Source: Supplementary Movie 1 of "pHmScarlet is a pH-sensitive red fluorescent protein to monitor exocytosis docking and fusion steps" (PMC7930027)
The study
The authors engineer a red pH-sensitive fluorescent protein, pHmScarlet, from mScarlet-I, and test it in cultured secretory cells and neurons as a label for following single vesicles at the plasma membrane.

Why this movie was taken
It tests the new label in a living INS-1 cell, an insulin-secreting line, stimulated with high glucose and high potassium. The cell expresses VAMP2, a vesicle membrane protein, tagged with pHmScarlet. The tag is dimmer at acidic pH (about 5.5 inside vesicles) and brighter near the pH of the medium (7.4). Imaging is by TIRF microscopy, which shows only a layer of roughly 100 nm next to the coverslip. There is one panel, in greyscale, showing one cell. The methods give an exposure of 50 ms for cell lines; the frame interval and playback speed of this file are not stated. No clock or scale bar is visible in the two frames checked, and the time of stimulation is not marked.

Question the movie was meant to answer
How does the fluorescence of individual spots and of the surrounding cell surface behave over time in a stimulated cell, and where do any changes occur?

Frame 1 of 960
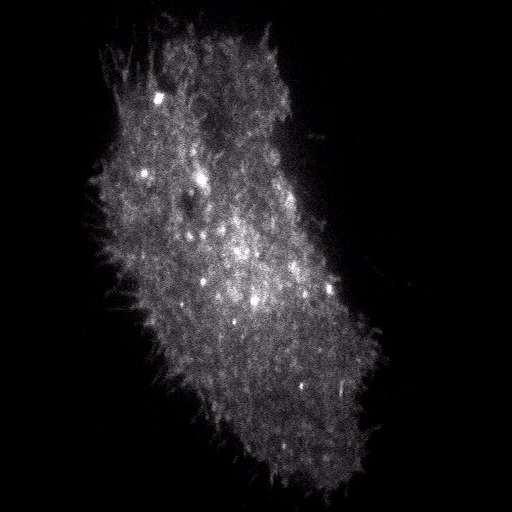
The INS-1 cell already carries VAMP2-pHmScarlet on its surface: a diffuse signal fills its footprint and extends into the fine filopodia along its edges, where the tag should face neutral medium. VAMP2 is the SNARE of secretory vesicles. In beta cells, glucose metabolism closes KATP channels, the membrane depolarizes and calcium enters; high potassium depolarizes it directly. Calcium then triggers docked vesicles to fuse, as VAMP2 zippers with syntaxin and SNAP-25 on the plasma membrane. The tag presumably sits on VAMP2's lumenal end, so an opening pore should let protons out and brighten it at that site. The spot should then fade as VAMP2 spreads into the membrane, or as the vesicle reseals and reacidifies or moves away. The experiment probes whether single events stand out above the surface pool.

For now, compact bright spots are scattered across the footprint, with a brighter, mottled zone near the cell's middle. One frame cannot say whether these are just-fused vesicles, VAMP2 clusters, or endosomes and vesicles not fully dimmed by acid. The few dark patches are probably places where the membrane lifts out of the TIRF layer. Whether stimulation has begun is unknown; only changes over time can identify fusion.

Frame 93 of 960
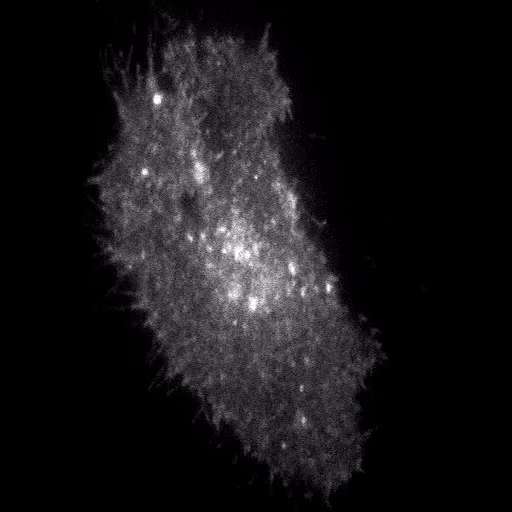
The cell probably completes a fusion at once, near its lower right flank. A faint streak of VAMP2-pHmScarlet sits there at frames 1–3, brightens by frame 5, becomes an intense round spot at frames 7–9, and is a soft patch by frame 13 that thins to almost nothing by about frame 25. A tethered carrier opening, its lumen neutralizing and its VAMP2 then diffusing through the plasma membrane would give this order: flash first, widening second. The elongated start suggests a tubular carrier or closely spaced vesicles rather than one round granule. Smaller, briefer bursts follow at the right flank (61), the upper edge (65) and in the central zone (75), so release is scattered, with no cell-wide burst.

Other spots behave differently. A compact one below the middle fades over frames 3–7 without a halo, so resealing and reacidification or departure are as likely as fusion. The large spot beside the dark patch holds to about frame 80, then dims. A new spot settles at the lower end by frame 93. The bright upper spots persist, so they are probably clusters or endosomes. The surface pool dims by about a tenth, probably through bleaching.

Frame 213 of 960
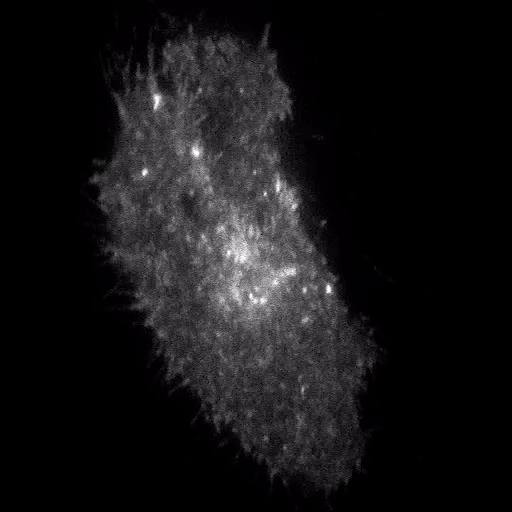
The cell fires several brief bursts, the clearest at its lower end. The spot that arrived by frame 93 stays dim and compact through frame 153, then flares at frame 155 to a large intense disc; over frames 157–163 its centre loses about half its brightness while the patch widens, so its total signal hardly changes. That is what VAMP2-pHmScarlet diffusing into the plasma membrane should do, whereas a vesicle leaving the TIRF layer would simply lose signal. The patch is nearly gone by frame 190. The spot was visible beforehand, so the vesicle was probably docked and not fully dimmed by acid.

Three other sites flash and widen: near the right flank at frames 109–111, faded by 119; in the lower central zone, compact at 149 and broad by 151–153; and at the upper edge at 163, where a burst also occurred at frame 65. Each probably reports a fusion, though traffic through the central zone makes that one less sure. By frame 213 a beaded streak reaches from that zone toward the flank, probably a tubular endosome or a row of carriers. The uppermost spot elongates, favouring an endosome over a fixed cluster. The surface pool still does not rise.

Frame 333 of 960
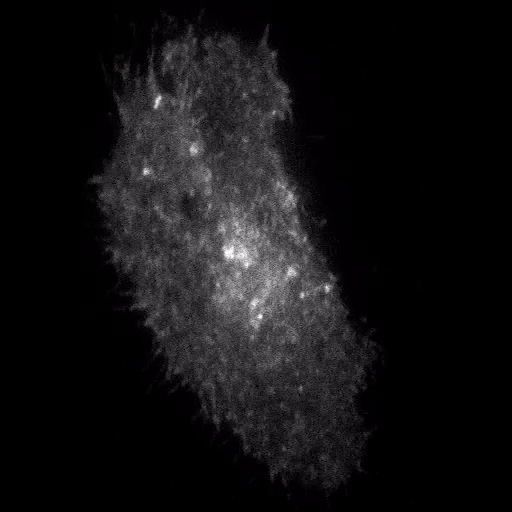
The cell releases at several separate places in this interval. Below the dark patch, where no spot stood out beforehand, VAMP2-pHmScarlet flashes at frame 217; by frame 225 its centre has dropped to under a third while the patch has widened enough to keep nearly all its signal, as diffusion out of a fused vesicle should. A larger burst near the right flank at frames 295–297 widens and fades by about 310. A compact flash below and left of the centre at 249 spreads by 253–255, and one in the central zone flares at 231 and subsides by about 240. This last site is distinct from the one that flared around frame 151, so the hub contains several sites. Near the lower end, a burst at 257 leaves a compact core that later flickers, suggesting partial release or a neighbouring vesicle.

The beaded streak fades after frame 213, leaving a bright outer end, then re-forms along the same line by frames 285–293. That favours repeated movement along a track, probably microtubules, over one stable tubule. By frame 333 a thin line joins the spot at the right flank to an inner one, probably a membrane tubule. Compact spots below the hub at 291–293 and 303 could be two vesicles or one carrier. The surface pool is slightly dimmer, probably through bleaching.

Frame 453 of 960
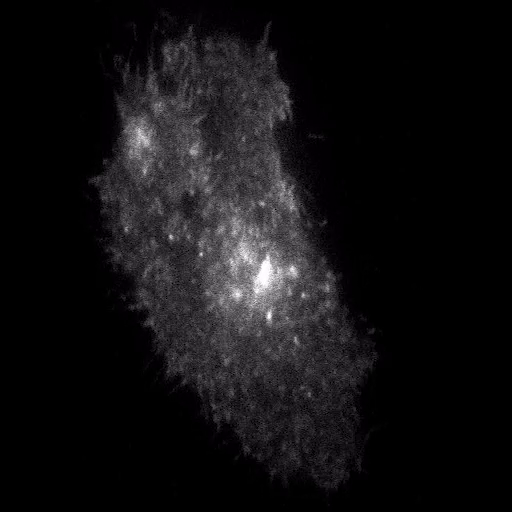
The cell shows two behaviours side by side, rapid dispersal and a lingering flare. On the upper left flank VAMP2-pHmScarlet flashes at frame 401 from a site with no clear earlier spot, spreads and is faint by 413. Almost the same place flashes again at 447; by frame 455 its centre has dimmed by more than half and the patch has widened, with its total signal unchanged. That conservation argues for VAMP2 diffusing in the plasma membrane, and the repeat suggests a favoured release site. At the hub's lower left edge another flash (403–405) spreads and fades by about 415. Below the hub, a short row of spots at 331–335 merges into a bright elongated patch at 339–341 that is lost by about 347, perhaps carriers fusing in place.

The intense structure beside the hub differs. It appears at frame 437, holds its size for about ten frames instead of collapsing, then brightens and lengthens again at 449–453. A cluster of vesicles opening in turn, or a near-neutral endosome in the TIRF layer, fits better than one round granule. The hub's compact structure dwindles and is lost by frame 453. The uppermost spot fades between 401 and 417, weakening the fixed-cluster reading. The surface elsewhere does not brighten.

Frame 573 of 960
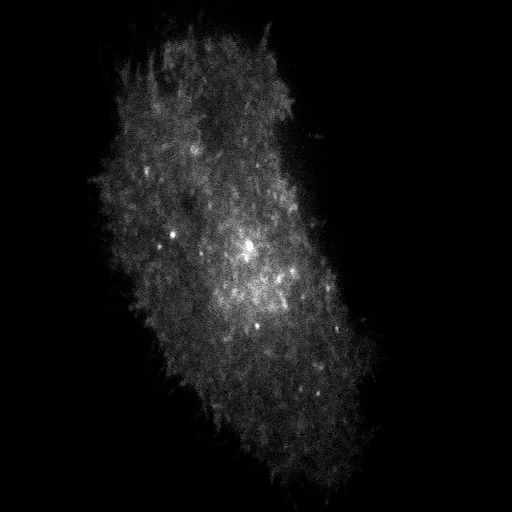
The cell now shows different fates for its VAMP2 structures. The upper-flank patch has almost dispersed by frame 473, as VAMP2 diffusing after fusion should. The intense structure beside the hub lasts longer, breaking up only gradually until about 480, which suits an endosome or several vesicles better than one collapse. New bursts follow elsewhere: at the lower end a compact flash at frame 485 becomes a patch more than twice as wide by 491, with its total signal roughly kept; below the hub a smaller one flashes at 481 and fades by about 489; and on the hub's upper edge (507) and lower part (565) two more brighten, widen and fade. All probably report fusions, with those in the hub less certain.

By contrast, a faint spot below the dark patch brightens in a step at frames 471–473 and stays compact and nearly fixed through frame 573. This may be a docked vesicle that opened but kept its VAMP2, or a near-neutral vesicle held at the membrane. A similar spot lower on that flank switches on at 481, holds steady, and is gone by about 525 without spreading; so sudden an end favours a carrier leaving the TIRF layer over slow reacidification. The hub gathers a bright core from about frame 535. The wider surface still does not brighten.

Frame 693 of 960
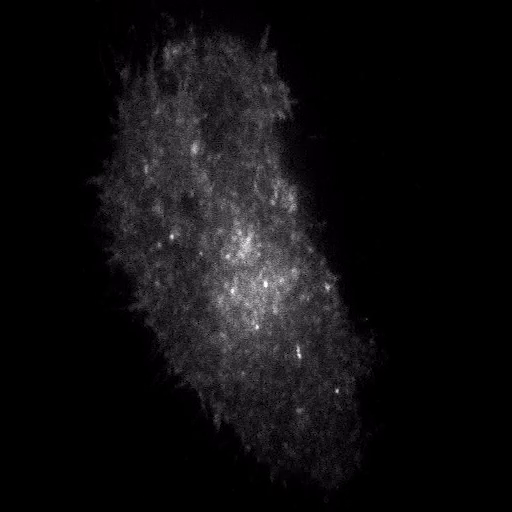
The cell enters one of its busiest stretches, with bursts across the hub, right flank and lower end. At the lower end, small VAMP2-pHmScarlet spots gather and one flares at frame 649, spreads by 653–655 and is nearly gone by 665; a burst occurred here at 485 too. Near the right flank a stationary compact spot turns into a broad ring-like patch at frame 643 and is gone by 651, the clearest picture here of a visible docked vesicle emptying its VAMP2 into the plasma membrane.

Just below the hub a second vesicle flashes at 649–651 right beside a spot that has held since about frame 593; the spot itself survives, then flares at 671–673, widens about threefold by 677 and disappears. Neighbouring vesicles therefore fuse separately, perhaps from a shared docking area. Another neighbour brightens at 673 but keeps a compact core. Within the hub, bursts at 597, 635 and, most strongly, 677–679 widen and fade, the last where one occurred at 565.

The retained spot below the dark patch dims gradually without moving or spreading, favouring bleaching or slow loss over collapse. The hub's bright core disperses by frame 693. A streak below the hub and a lower spot are bright by then. The surface pool still does not rise.

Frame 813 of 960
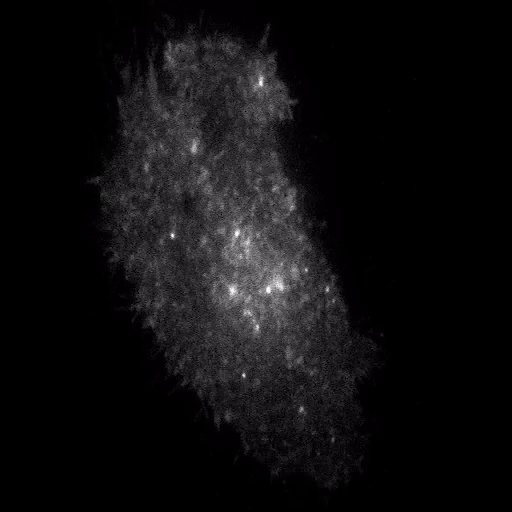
The cell keeps fusing vesicles at scattered sites, most clearly on its left flank. There VAMP2-pHmScarlet flashes at frame 757, where no spot stood out before; the patch more than doubles in width by 765 while its centre dims, and it thins into the surface by about 785. That is the order expected of a pore opening, the lumen neutralizing and VAMP2 diffusing away. Briefer bursts occur beside the streak (695, where one flashed at 481), below the hub (739, close to the 673 site) and at the upper end (753).

The streak itself stays put to frame 765, so it is probably docked or tethered. It contracts into an intense round spot at 767, holds for about ten frames with a diffuse halo, then breaks up by 785, leaving a faint patch. A delayed or stepwise release fits, though a merging endosome is possible. At the upper end a compact spot flashes at 793 and fades by about 807 with little spreading. Across from it an elongated one flashes at 799; its halo spreads but a compact core remains at 813, so only part of its VAMP2 has dispersed.

Right of the hub, a bright spot breaks into mottled patches by 753 and a new spot is there at 813; fusion and endosome traffic both fit. The spot below the dark patch persists. The wider surface does not brighten.

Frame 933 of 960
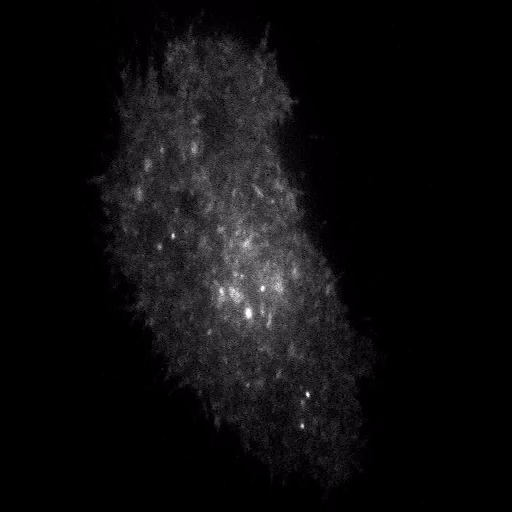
The cell both retains VAMP2 at its brightest site and continues to fuse vesicles elsewhere. Just below the hub, the faint beaded track flares at frames 847–849 into an intense VAMP2-pHmScarlet spot with a beaded tail. The tail is mostly gone by 873, but the head keeps its place, size and brightness through frame 933. Full collapse would have dispersed it many times over, so a near-neutral endosome that gathered carriers is likelier, though a vesicle that opened and kept its VAMP2 is possible.

Dispersal is fast by comparison. At the lower end a spot flashes at 849 and is a faint, much wider patch by 853. Between hub and lower end, a long-held spot gains a neighbour by 889, flares with a halo at 901–903 and is a faint patch by 905, fitting a docked vesicle opening. Hub bursts at 895–897 and 915, and one on the left flank at 931, also fade within a few frames.

A carrier near the lower end can be seen travelling inward over frames 863–871, then stopping beside a second spot, so delivery to the membrane is visible here. Another spot there flares at 913, loses its halo by about 919 and stays compact, as partial release or a fused neighbour could produce. The upper-end core fades over 833–873. The wider surface still does not brighten.

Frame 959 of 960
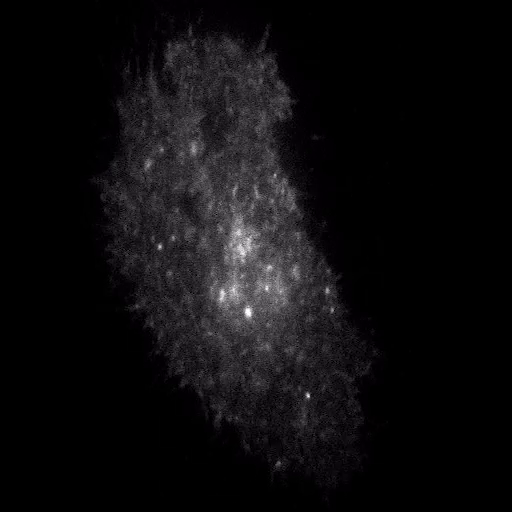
The cell ends the movie still releasing locally. At its lower end, the lower of two compact VAMP2-pHmScarlet spots holds still through frame 939, broadens at 941, is a soft patch at 943 and is almost gone by 945. This suggests a docked, incompletely dimmed vesicle opening and its VAMP2 diffusing into the plasma membrane. Its neighbour stays compact, so a general shift in focus or adhesion is unlikely. Below the hub a compact flash at 947 is lost by 949. In the hub, one spot flashes at frame 953 and a second lights up just below it at 955; both have merged into a broad, mottled patch by 959. Two neighbouring vesicles opening in quick succession would do this, and bursts occurred close to the first spot at 635 and 897, though endosomes entering the TIRF layer remain possible there.

The bright spot farther down that zone still retains its VAMP2, strengthening the case against full collapse. Below the dark patch, one spot dims as its neighbour brightens around frame 946, without clear movement, perhaps from independent pH or axial changes. New spots at the right flank and lower edge cannot yet be classified. The wider surface never brightens, so any release stayed local and asynchronous.

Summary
In a stimulated INS-1 cell, calcium entry should drive VAMP2 to zipper with syntaxin and SNAP-25, fusing vesicles with the plasma membrane. An opening pore should let protons out, brighten VAMP2-pHmScarlet, then let VAMP2 spread sideways. The cell starts with a substantial surface pool and scattered spots, and then shows this sequence many times, one site at a time. A spot flashes abruptly, widens two- to threefold as its centre dims, and is usually gone within some 10–30 frames: for example at frames 7, 155, 217, 295, 401, 447, 485, 643, 649, 757, 849 and 941. Some flash where no spot was visible before, others where a dim spot had been waiting. Other structures keep their VAMP2: a spot below the dark patch brightens at 471–473 and stays compact for hundreds of frames, and one below the hub flares at 847–849 and is unchanged at 959. The central hub also gains and loses bright structures that probably include endosomes. The surface pool dims smoothly to a little over half its starting brightness, so bleaching, perhaps with retrieval, outweighs any delivery.

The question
Individual spots change abruptly, locally and independently, while the surrounding surface never brightens cell-wide. In the best-isolated bursts (155, 217, 447, 485) total signal stays roughly constant for several frames while the patch widens and its centre fades. That is expected of VAMP2 diffusing in the plasma membrane and hard to explain by a vesicle entering or leaving the TIRF layer, so these are best read as fusions. About 47 bursts brighten and spread in this order; read backwards in time, the movie yields only 13, so most are genuinely directional but some may be traffic. They are spread through the whole movie without one synchronous burst. About a third lie in the hub, which is under a tenth of the footprint, though its bright, busy background makes false calls likeliest there; the rest are along both flanks and at both ends. A few places flash repeatedly: the upper left flank (401, 447), lower end (485, 649) and lower hub (565, 679). Without a pH control, cargo marker or stimulation mark, vesicle type and dependence on the stimulus remain open. Rates cannot be given because the frame interval is unknown.

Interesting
1. Some vesicles are visible and stationary before they flash (93–153, 633–641, to 901, 933–939), while others appear from nothing (217, 401, 757). The first may be docked vesicles not fully acidified; the second, well-acidified ones. They need not be insulin granules: beta cells also release synaptic-like microvesicles under glucose and potassium (PMC3913683), and VAMP2 serves recycling vesicles in other cells (PMC4571095). Confidence is high for the two behaviours, low for identity. Test with brief acid and ammonium pulses, and an insulin-granule cargo such as NPY.

2. Some bright spots keep their VAMP2 (471–813, 847–959), and some bursts lose a halo but leave a compact core (799–813, 913–933). This could reflect a restricted pore, VAMP2 clustering, a close neighbour or a near-neutral endosome. Confidence is high for retention, low for mechanism. External acid would quench only spots open to the medium; dynamin inhibition and a clathrin marker would probe pore closure and retrieval.

3. A beaded streak beside the hub fades and re-forms along the same line (213–293), and a beaded track lies below the hub at 813–853. Microtubules may guide endosomes or carriers there and so help explain the repeated bursts nearby. Confidence is moderate for the track, low for the link. Test with labelled microtubules, Rab11 or transferrin receptor, and nocodazole.

